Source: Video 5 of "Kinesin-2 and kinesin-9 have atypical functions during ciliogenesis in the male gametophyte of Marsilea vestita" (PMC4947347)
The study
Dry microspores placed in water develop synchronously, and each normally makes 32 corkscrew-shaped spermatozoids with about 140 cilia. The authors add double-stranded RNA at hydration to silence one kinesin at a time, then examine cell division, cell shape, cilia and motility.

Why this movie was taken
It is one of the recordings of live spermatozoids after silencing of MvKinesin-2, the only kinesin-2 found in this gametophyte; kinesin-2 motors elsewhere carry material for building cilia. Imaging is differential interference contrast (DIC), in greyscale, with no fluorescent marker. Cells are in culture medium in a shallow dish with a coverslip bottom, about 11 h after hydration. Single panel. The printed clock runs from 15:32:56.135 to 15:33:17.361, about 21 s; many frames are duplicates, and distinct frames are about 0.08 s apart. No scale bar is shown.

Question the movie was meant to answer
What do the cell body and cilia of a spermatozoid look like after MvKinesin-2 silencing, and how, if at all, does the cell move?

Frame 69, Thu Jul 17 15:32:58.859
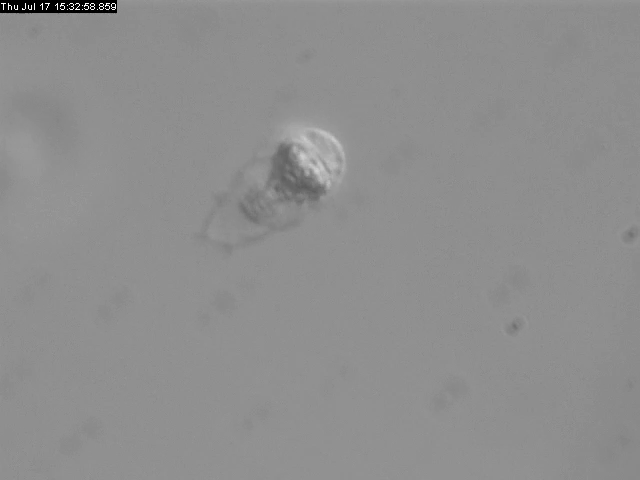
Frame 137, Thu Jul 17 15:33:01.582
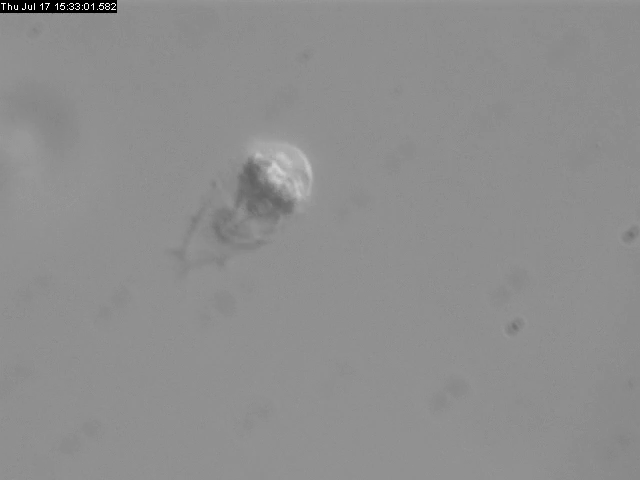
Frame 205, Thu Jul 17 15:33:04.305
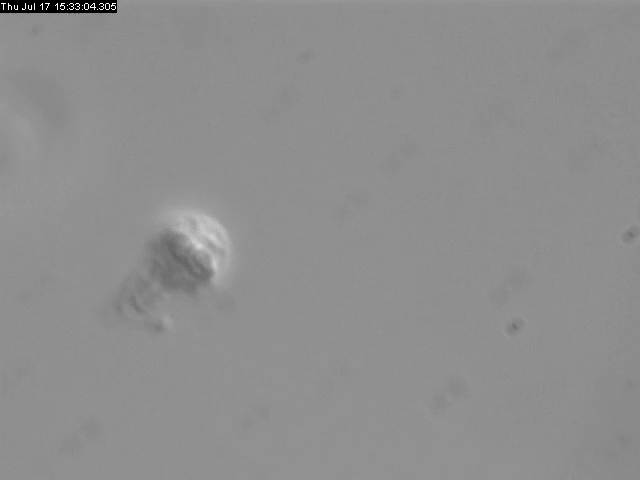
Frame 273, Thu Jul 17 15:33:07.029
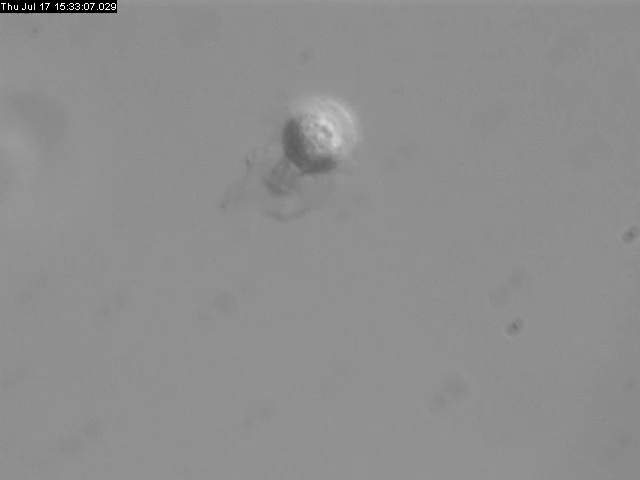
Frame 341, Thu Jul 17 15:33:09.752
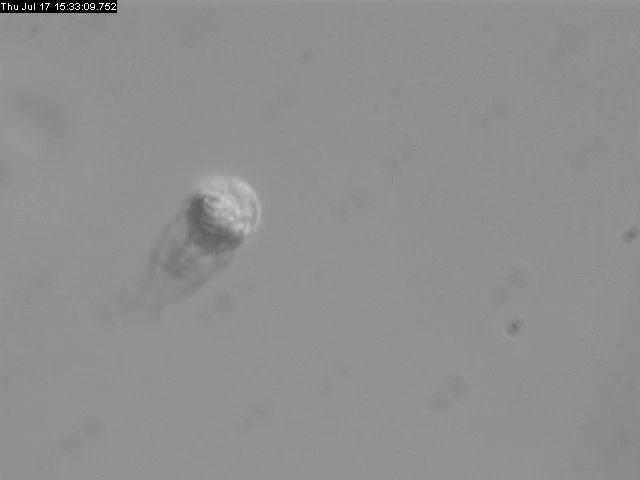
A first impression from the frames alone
The same forward-pointing ciliary basket recurs in retreat at different speeds, suggesting a reverse beat mode rather than passive trailing. Seen: in separate retreats the cilia form a similar pointed basket. Side strands run forward from beside the coil to an apex close to the cell axis, roughly 1.7 to 1.8 vesicle diameters from the vesicle centre. The outline is much alike during fast backing (349) and near the stop at the end of a retreat (440). Knowledge: cilia this thin relax quickly in water, so a basket made only by drag should open or slacken as speed falls. Chlamydomonas switches to a symmetric beat with flagella held forward when it swims backward. Inference: retreat may be a distinct reverse gait, and silencing could have made it frequent or failed to suppress it. The kinked outline during an advance (527) shows the link to direction is not absolute.

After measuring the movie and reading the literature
Fern sperm backs up with cilia held forward
In one kinesin-2-silenced fern sperm shuttling along a line, the cilia form a pointed basket ahead of the cell during each retreat, of a size that hardly depends on backing speed, but the basket closes only after backing has begun, so whether it drives the retreat is open.

First, what is missing. No wave can be resolved at 25 frames/s, calcium was not tested, and there is one silenced cell and one untreated swimmer. One test went against the idea of a reverse gait: the basket closes after backing has begun.

What is seen. The spermatozoid in Video 5 shuttles along a nearly straight line, with six complete retreats in 21 s. Two neighbouring objects do not follow it, so stage or bulk-water motion is unlikely. In the five retreats viewed frame by frame, cilia on both flanks run forward and meet ahead of the coil. In advances they mostly lie crosswise, kinked or as a single strand. A shape index trained on other cycles tells the directions apart in six of six cycles, AUC 0.90-1.00, though 10-18% of advance frames also score as basket.

The first reader's main check mostly holds. Within retreats reach does not rise with speed, and width does so only weakly at one threshold of three. Forward motion at about 100-190 px/s does not sweep the cilia back. This speaks against simple drag and makes an actively held posture the best reading, at about 50%.

What speaks against it. By eye the basket closes 0.2-0.6 s after velocity turns backward in five of five montaged retreats, often at about 200 px/s already. Above 70 px/s the fastest frames are slightly less basket-like (rho -0.21). The basket clearly outlasts the turn in only three of six. Something else could start the retreat, with the cilia trailing and soon saturating. A thread is poorly supported: position adds nothing once time since the switch is known.

Silencing cannot be blamed or cleared. The untreated cell has no vesicle-first run; the kinesin-9B cell has three short ones, the largest mostly defocused with an open arch of cilia. The closed basket was found in none of five other movies.

The paper prints the forward cilia in Fig. 4d as long cilia and describes rolling in place. It does not, in the passages read, report retreats. In this cell reach is about 12% greater in retreat, which would affect stills chosen then; true length remains open. Figs 1-3, 5, 6 and the PDFs were not opened.

Reversal by changed ciliary waveform is known in Chlamydomonas (PMC11621555). What is left as new is the tie between a forward basket and retreat in one fern sperm, which high-speed films of untreated and silenced cells could decide.

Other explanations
1. Passive streaming while something else drives the retreat (about 28%). For: basket follows the start of backing by 0.2-0.6 s by eye. Against: no clear scaling with speed, no backward sweep in advance. Drag that saturates at low speed is not excluded.

2. Elastic thread pulling the cell back (about 12%, could combine with 1). For: one line of travel; speed falls within phases. Against: speed relates weakly to position (r -0.30, -0.42) and not at all once time since the switch is included (coefficients 0.02, 0.01 per s); no thread seen.

3. Stage or fluid motion (under 5%). Against: two neighbouring objects do not follow.

4. Roll, tilt or focus changing which cilia are visible (about 6%). Against: in-focus frames only, held-out prediction works.

5. Silencing caused the reversals: cannot tell. 1 knockdown cell with, 1 untreated cell without, 1 kinesin-9B cell with possible short backing.

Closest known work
Nearest opened: PMC11621555 (passages). Chlamydomonas has a transient, spontaneous symmetric waveform that makes the cell swim in reverse, with switching regulated by CAV2. Same: brief spontaneous backing with changed cilia. Differs: two flagella, an alga, waveform defined; here many cilia on a fern sperm and only an outline. 

PMC4947347 (source, opened): the basket in stills, read as length; no backing reported.

PMC8208649 (Paramecium backward swimming after a calcium action potential; abstract only, not opened).

Eight searches found no open paper on backing with forward cilia in fern sperm. Older fern-sperm work is mostly not open and was not covered. Left as new: the tie between a forward basket and retreat in one fern sperm.

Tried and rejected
Centroid and disk tracking were unreliable and replaced by template tracking. The first reach measure hit its limit of 112 px and was discarded, replaced by a longer window with three thresholds. Spectra gave no consistent beat or roll frequency, so no wave claim is made. A spring-tether fit gained no support. Specks were rejected as a stage reference. My earlier statements that the basket follows onset by only about 0.1 s and that it always outlasts the turn were too strong and are corrected here.

